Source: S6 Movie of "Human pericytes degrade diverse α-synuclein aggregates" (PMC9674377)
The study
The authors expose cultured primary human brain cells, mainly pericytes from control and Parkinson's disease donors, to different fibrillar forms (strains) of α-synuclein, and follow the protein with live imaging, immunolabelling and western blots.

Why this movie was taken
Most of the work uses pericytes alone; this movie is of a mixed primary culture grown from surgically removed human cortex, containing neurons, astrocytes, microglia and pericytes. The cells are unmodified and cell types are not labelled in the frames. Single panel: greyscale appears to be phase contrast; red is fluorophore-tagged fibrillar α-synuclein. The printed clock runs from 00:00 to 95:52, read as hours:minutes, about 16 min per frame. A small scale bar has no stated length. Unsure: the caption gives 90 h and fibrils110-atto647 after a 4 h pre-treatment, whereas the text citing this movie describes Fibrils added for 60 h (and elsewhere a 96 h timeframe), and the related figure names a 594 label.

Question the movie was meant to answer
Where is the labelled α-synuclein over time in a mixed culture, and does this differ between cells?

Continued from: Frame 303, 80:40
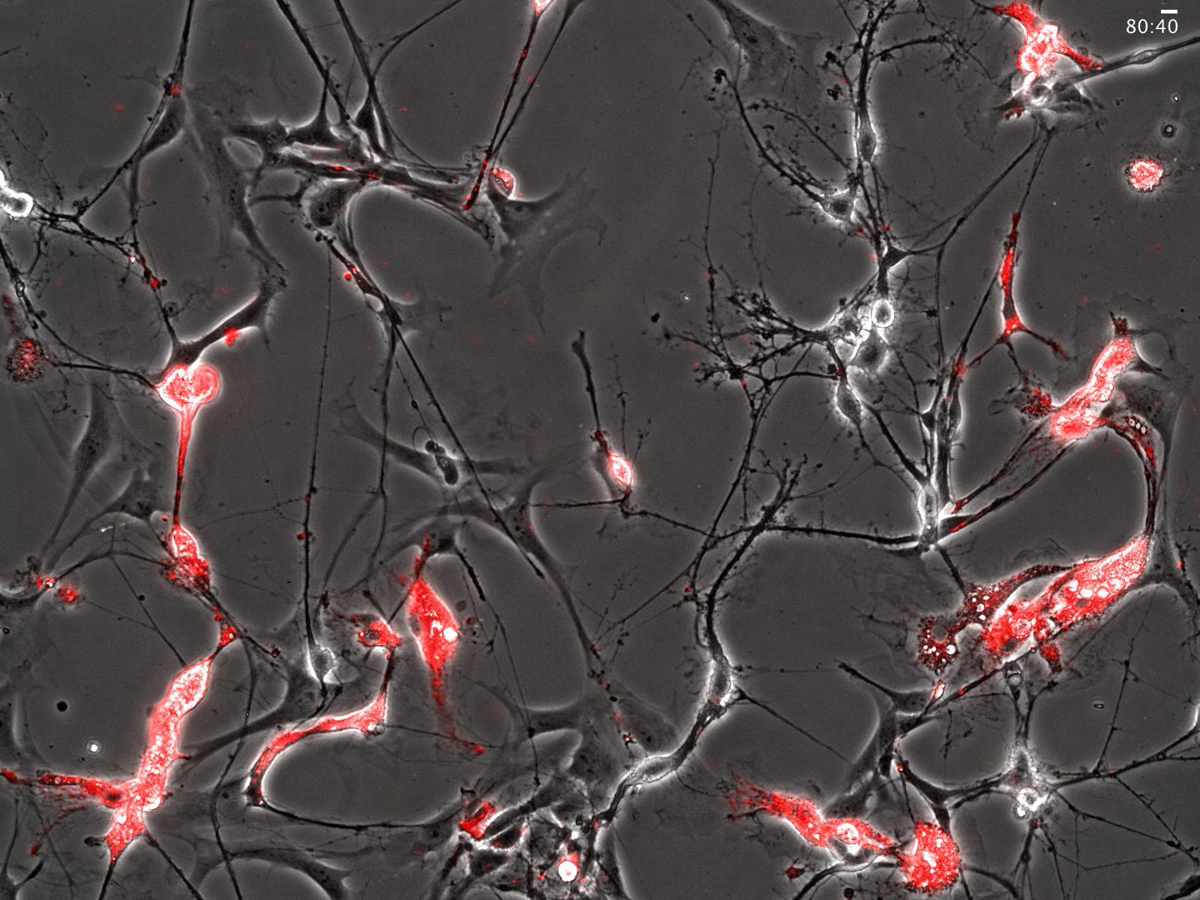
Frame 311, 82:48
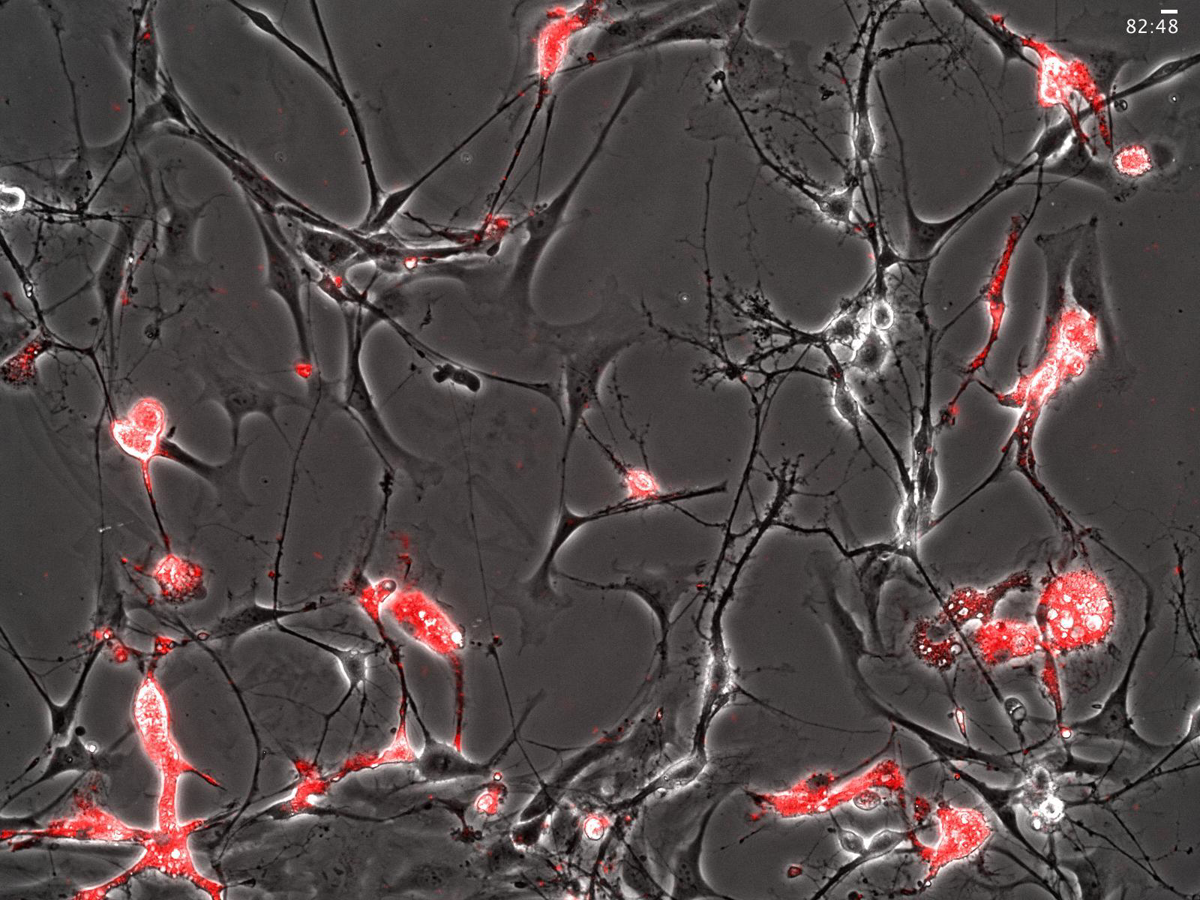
Loaded cells are contracting and re-spreading, and their fibril label moves with them without clear loss. At left, the small labelled body leaves the loaded cell within about 16 minutes, riding the tip of its weakly labelled host's process. It stays a discrete spot through 82:48. Contact therefore ended without visible delivery in either direction, though uptake by the host is still unproven. The loaded cell's stalk thins and the piece below it rounds up, still bright.

The large vacuolated cell gives up its stretched shape by about 81:44 and becomes a vacuole-filled disc, further evidence that this form is reversible. Its dimmer neighbour still does not catch up.

In the central pair, the spindle presses against the curved cell by 81:28. Both stay bright as they realign, and sparse puncta linger above them, in a thin sheet or as a trail.

At far upper right, a loaded cell extends toward the ragged body, but engulfment is not shown. The compact chain stays mostly unlabelled.

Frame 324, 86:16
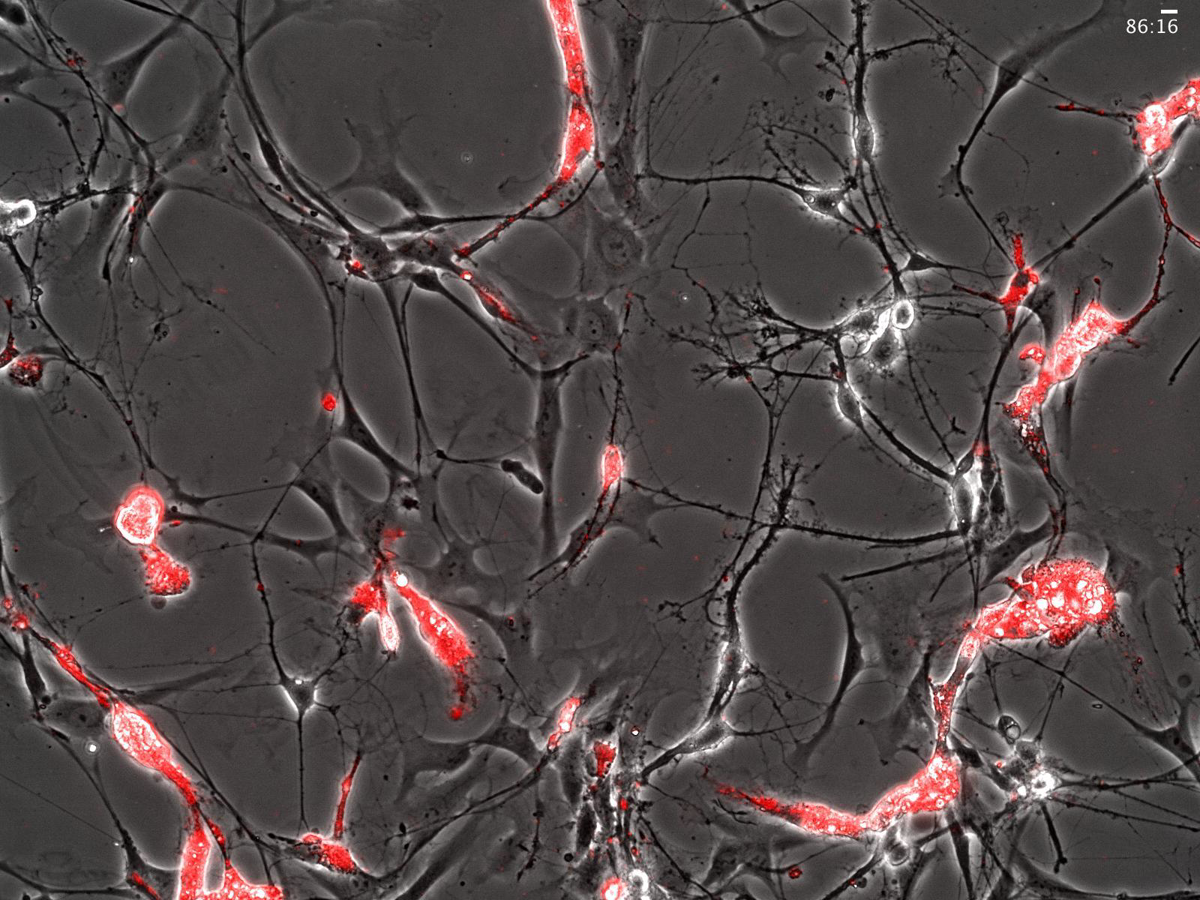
Loaded cells are gathering into fewer, larger groups, and their fibril label travels with them without clear loss. In the central pair, a small teardrop-shaped loaded body moves steadily up the strand toward the upper cells, while the strand to the cell below breaks between 84:24 and 85:12. Both ends stay labelled, so the body was probably migrating, carrying its cargo away.

At left, the stalk shortens until the loaded cell and lower body touch by 86:16, still distinct. That revives reattachment or regathering, which I had called unlikely.

At far upper right, a loaded cell covers the ragged body by about 85:12; engulfment, rejoining and overlap remain possible. The large vacuolated cell's cluster links to the elongating loaded pair below by 85:12. Its dimmer neighbour can no longer be told apart, so that transfer comparison ends without an answer.

The small body on its weakly labelled host stays discrete. The compact chain remains mostly unlabelled, although a faint patch near its lower end follows contact by a loaded tip, perhaps a deposit.

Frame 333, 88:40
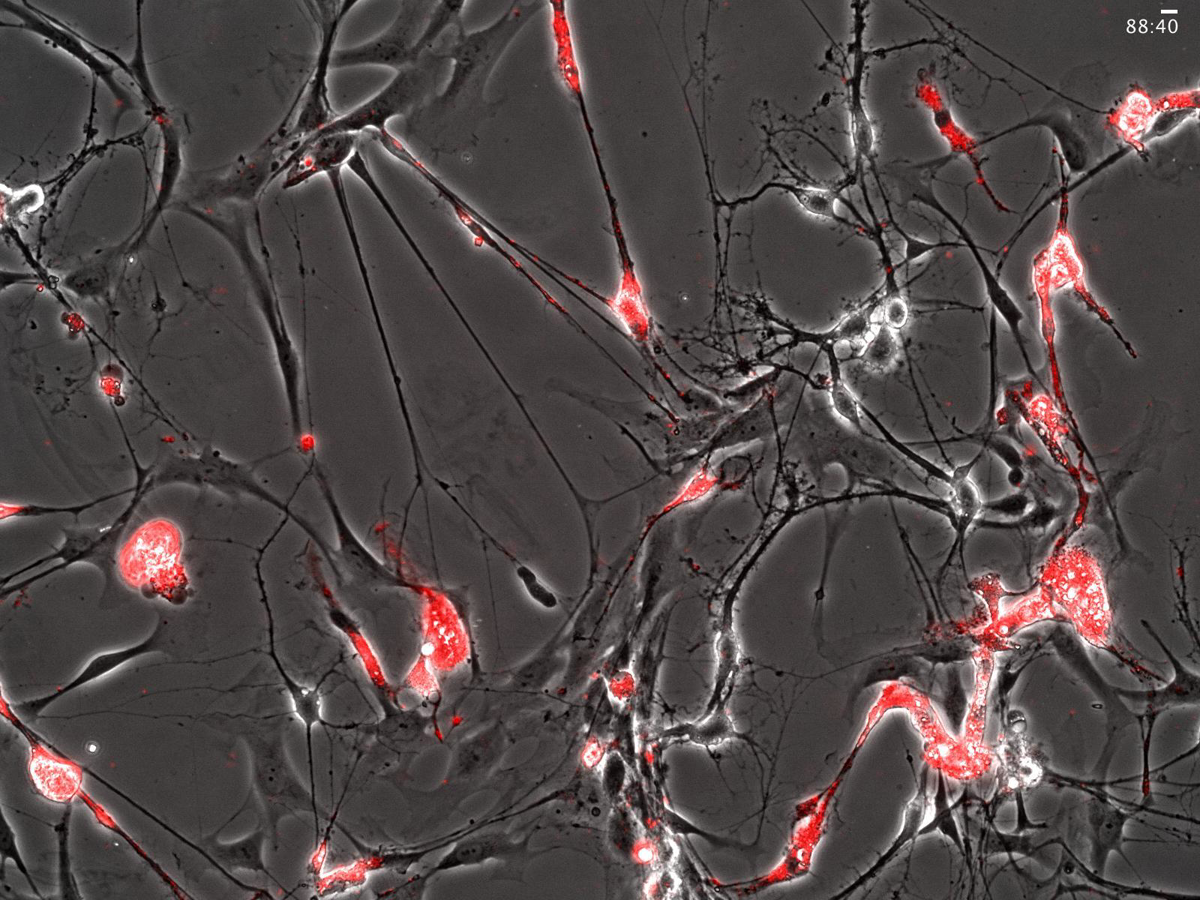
Tension is now rearranging the network, and loaded cells change shape with it while keeping their fibril label. The flat-cell junction is drawn away from the compact chain as other almost unlabelled flat cells reach the chain. Between them, the bundle-riding cell ends as a body on a long, taut process. The teardrop-shaped body turns aside toward these flat cells, so it was not simply heading up its strand.

At left, the loaded cell and lower body become one rounded mass by 88:40, which favours reattachment or fusion, although stacking is possible. A large loaded cell below them slides out of view by about 87:36, so the drop in label in view here is largely departure, not clearance. At upper right, a small loaded cell detaches and migrates off alone, still bright.

At lower right, one arm buckles into an arch. From about 87:36, sparse puncta spread over a flat cell beside the vacuolated cluster, either uptake or an overlapping loaded lamella.

The faint patch shifts off the compact chain with dark neighbouring cells, so my suggested deposit on the chain is unlikely.

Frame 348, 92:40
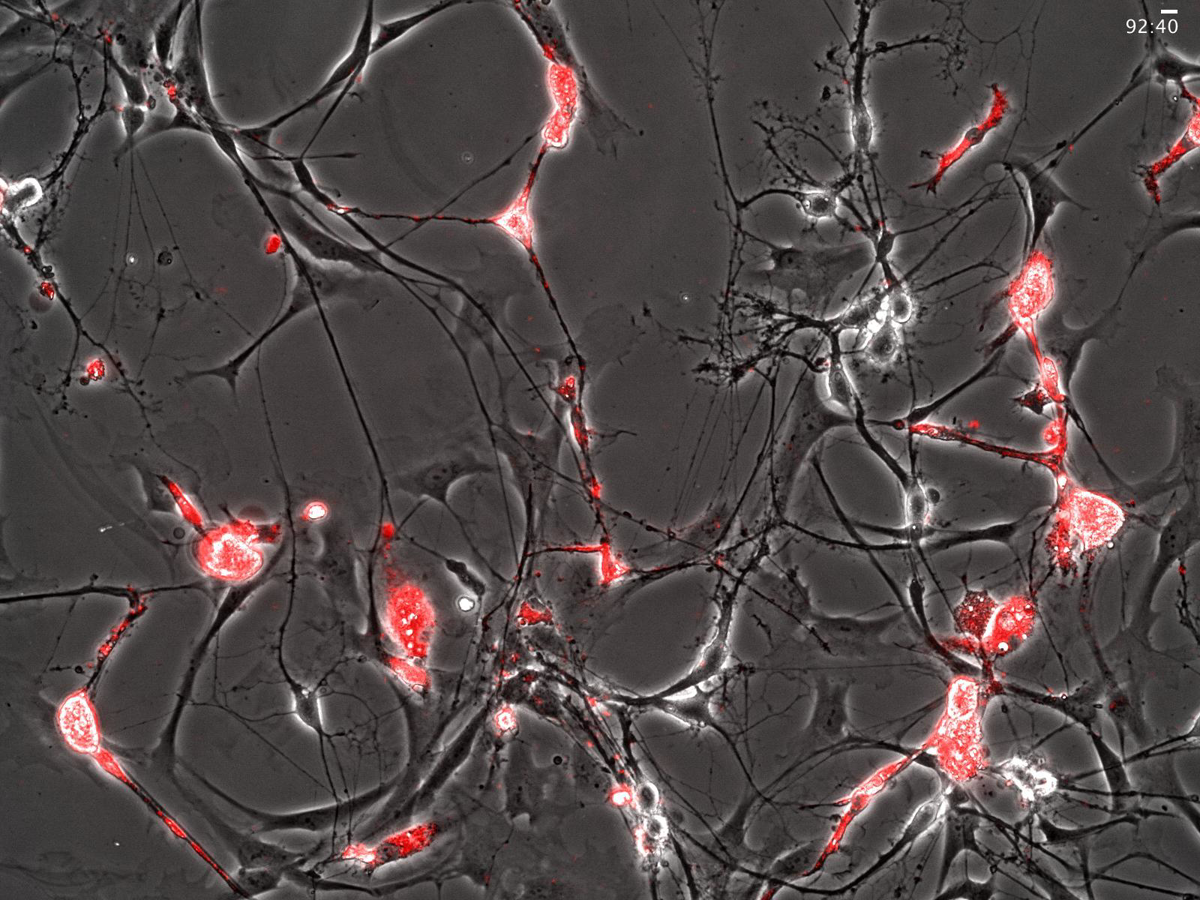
Loaded cells break old links and form new ones, with fibril label still following their bodies. At lower right, the bright bridge to the large vacuolated cell parts between 91:20 and 91:52, and the arched arm shortens until its label is drawn into one compact body by 92:40, consistent with retraction rather than clearance.

A dim, punctate cell emerges there, first as a crescent, then rounded against a bright partner with a sharp border. It may be the dimmer vacuolated neighbour I lost sight of; if so, long contact still has not equalised their loads. Its thin edge may also explain the sparse puncta I placed on a flat cell.

At left, the rounded mass re-spreads. The spindle apparently leaves its curved partner after 90:00, compacts, then stretches toward this mass by 91:52, and a small, bright, rounded body that is probably the same cell lies beside the mass by 92:40. The small labelled body rides its host's rapid withdrawal by 90:00, still discrete.

A labelled process nears the compact chain by 92:40, but the chain remains mostly unlabelled.

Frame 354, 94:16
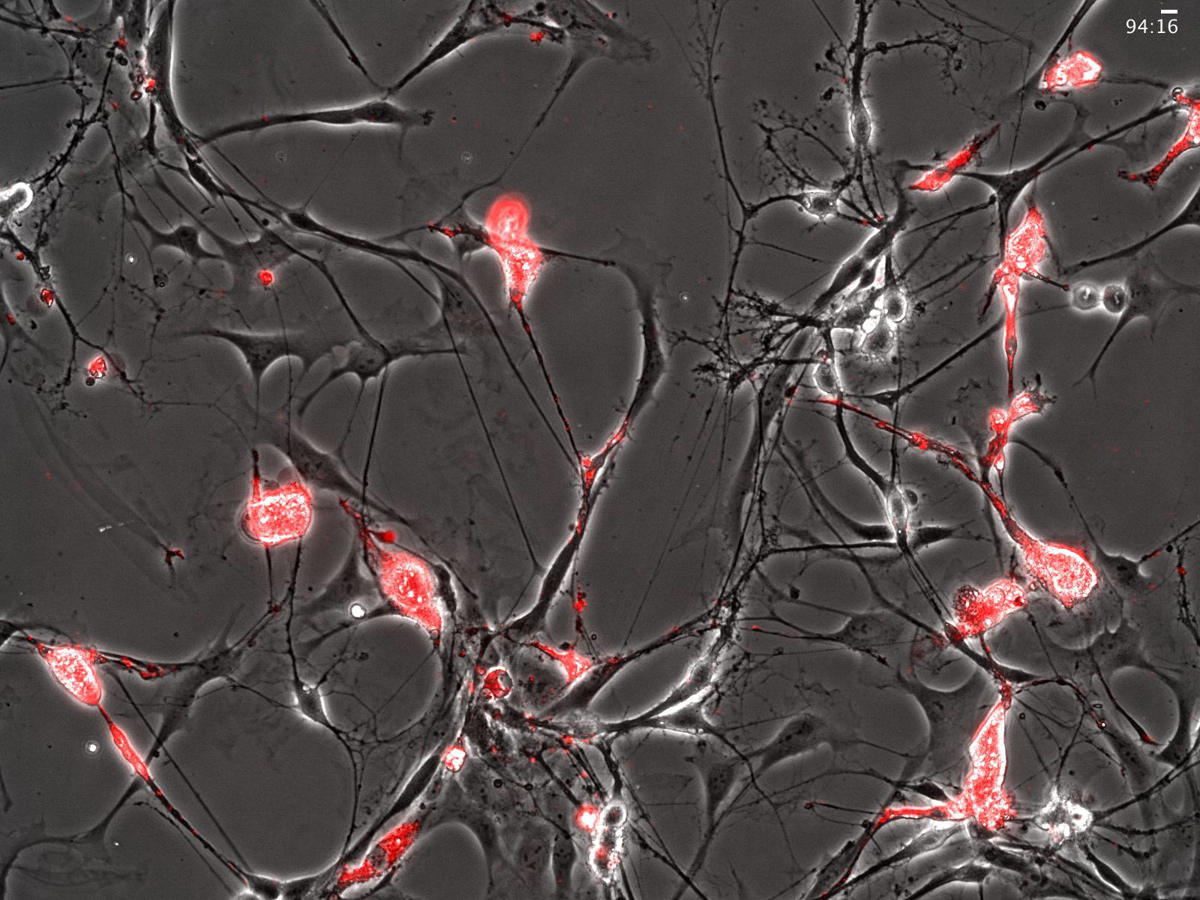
Loaded cells compact and regroup, and their fibril label stays with them. At upper centre, a loaded cell lets go of the strand above it by about 93:12, rounds up and is drawn down onto its partner. Its blurred outline suggests it has lifted off the substrate, and the tag goes with it.

At left, a small rounded, labelled body is taken against the larger mass by 93:12 and is no longer separate; engulfment, regathering or stacking would look alike. At lower right, the dim cell shrinks to a dark, vacuolated cap as its bright partner stretches across it, so their border is again unreadable and their loads cannot be compared.

The large vacuolated cell draws into a teardrop, and its labelled process now extends across the compact chain, which remains mostly unlabelled.

At far right, an almost unlabelled flat cell rounds up around 94:00 and appears as two touching, refractile bodies by 94:16, probably division, so at least some low-uptake cells seem healthy.

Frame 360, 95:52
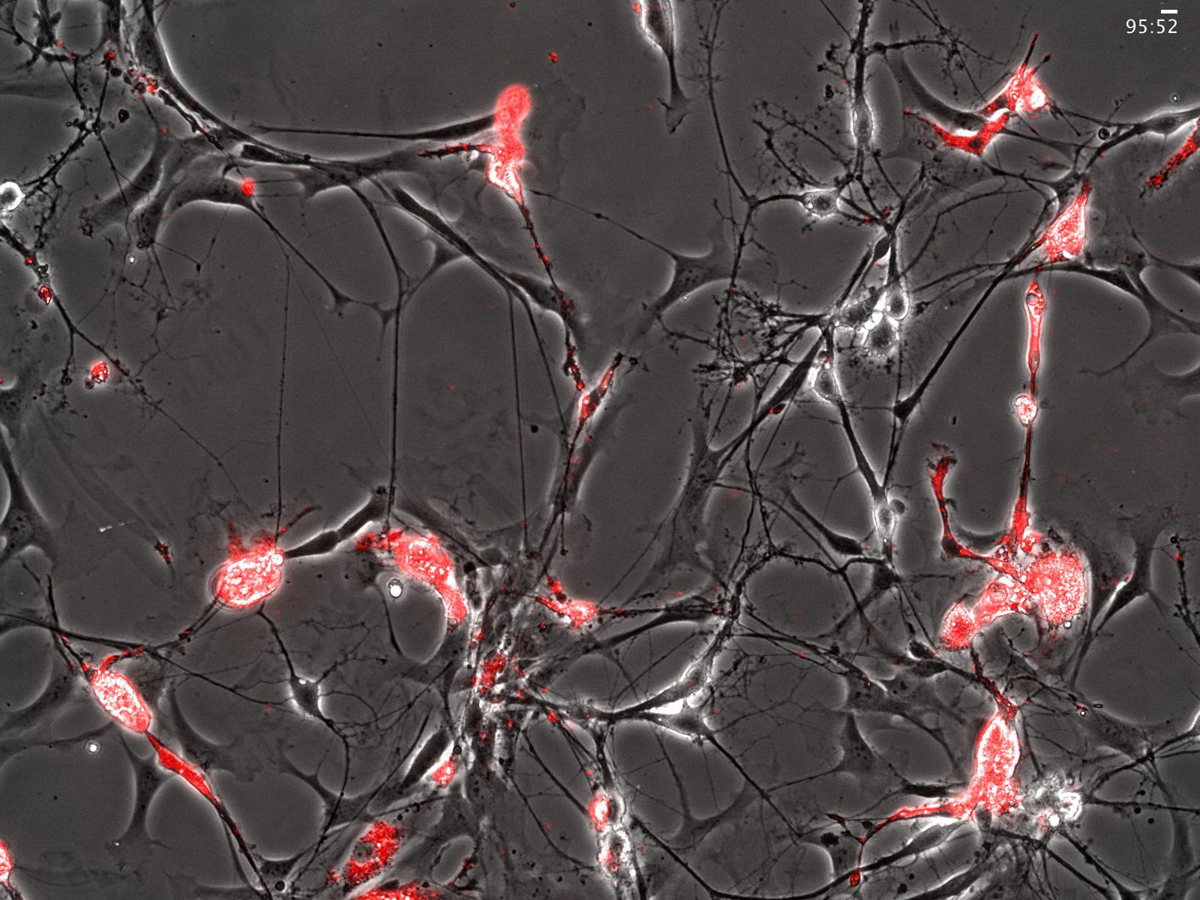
The movie ends with fibril label still concentrated in a mobile subset of cells. The large vacuolated cell withdraws its process from the compact chain between 94:16 and 95:04, leaving the chain mostly unlabelled, and spreads into an arch with its neighbours. The dim cell's former place now holds a bright lobe, but identities and borders are lost, so a late load increase cannot be told from overlap.

At left, an almost unlabelled flat cell contracts by 95:20 into a spindle strung between two loaded cells. It gains no visible label, while the network above pulls away along thin, taut strands. The small labelled body rides its host upward, still discrete. At far right, the paired refractile bodies flatten by 94:32 and lie as adjoining cells that then draw apart, which makes division very likely.

Overall, uptake differed strongly between cells and retention dominated once the label in view levelled off near 48 hours. Bulk transfer was never shown. Discrete particles and fragments did pass between cells by surface contact, so this route is open, and slow degradation remains possible.

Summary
In this mixed human cortical culture, cells compete to collect α-synuclein fibrils, probably by endocytosis or phagocytosis, and hold them, probably in lysosomes. At 00:00 the visible label lies mostly on open substrate. Vacuolated, microglia-like cells are faintly labelled by about 2 h and strengthen over the first day, as do some flat and slender cells. The largest aggregate stays put until cells move it around 4 h, and a smaller particle is dragged onto a cell at 41:52, so collection is partly local and active.

Label in view rises almost steadily to about 47 h, then fluctuates around a plateau, so retention dominates only from about two days. It falls by about a quarter after 86 h, at least partly because a large loaded cell leaves the view. Loaded cells migrate, stretch, round up and regroup while remaining bright to 95:52, and puncta follow their bodies into and out of processes, as expected if label-filled compartments move with the cytoplasm. Meanwhile tension rebuilds the network as strands tighten, buckle and recoil. The compact, probably neuronal chain and many flat cells stay mostly unlabelled, although some flat cells collect single spots. Long contacts produce no demonstrable bulk transfer, but discrete particles and shed pieces pass from cell to cell.

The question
The movie answers this partly. It clearly shows label moving from substrate (00:00) into a subset of cells (12:00 onward), where it persists (55:12, 73:12, 82:48, 95:52). Loading clearly differs between cells: the vacuolated cells are bright while the compact chain and many flat cells remain nearly unlabelled (55:12, 73:12). The chain stayed so with a loaded cell against its flank from about 16 to 65 h. Even two similar, touching vacuolated cells differ (73:12).

It does not show which cell types differ, because none are marked and shape proved unreliable. Phase contrast cannot always separate internal from attached label, and the brightest cells may hide slow gain or loss. Several almost unlabelled flat cells probably divided (54:40, 76:40, 79:52, 94:16), so low load may partly reflect dilution or late birth. The tag does not report whether fibrils are intact.

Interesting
1. A dim vacuolated cell bordered a bright neighbour from about 62 h, brightening slightly but staying below half its mean signal at 73:12; another dim cell had roughly doubled its label between 12 and 24 h. Uptake or degradation may differ within one cell type. The difference is clear; its cause is not. Test: a second-colour fibril pulse with lysosomal pH, protease activity and cell-type markers.

2. Discrete label changed hands without bridges. A spot passed from a flat cell to a fine beaded process (41:36) and then to another flat cell (53:36). A loaded process tip came off near 56:00, and apparently part of it later rode a weakly labelled host to the end. The hand-over is well supported; the long lineage is likely, and uptake is unproven. Test: label donor and host membranes differently, then use confocal imaging with surface-label quenching.

3. Loaded cells switched between vacuole-filled discs and stretched forms (62:56–65:52; 82:48). Vacuolated shape may be a reversible state, perhaps set by adhesion or tension, making identification by shape risky. The switching is well supported; the mechanism is a guess. Test: live microglial and pericyte reporters with myosin inhibition, compared with fibril-free cultures.

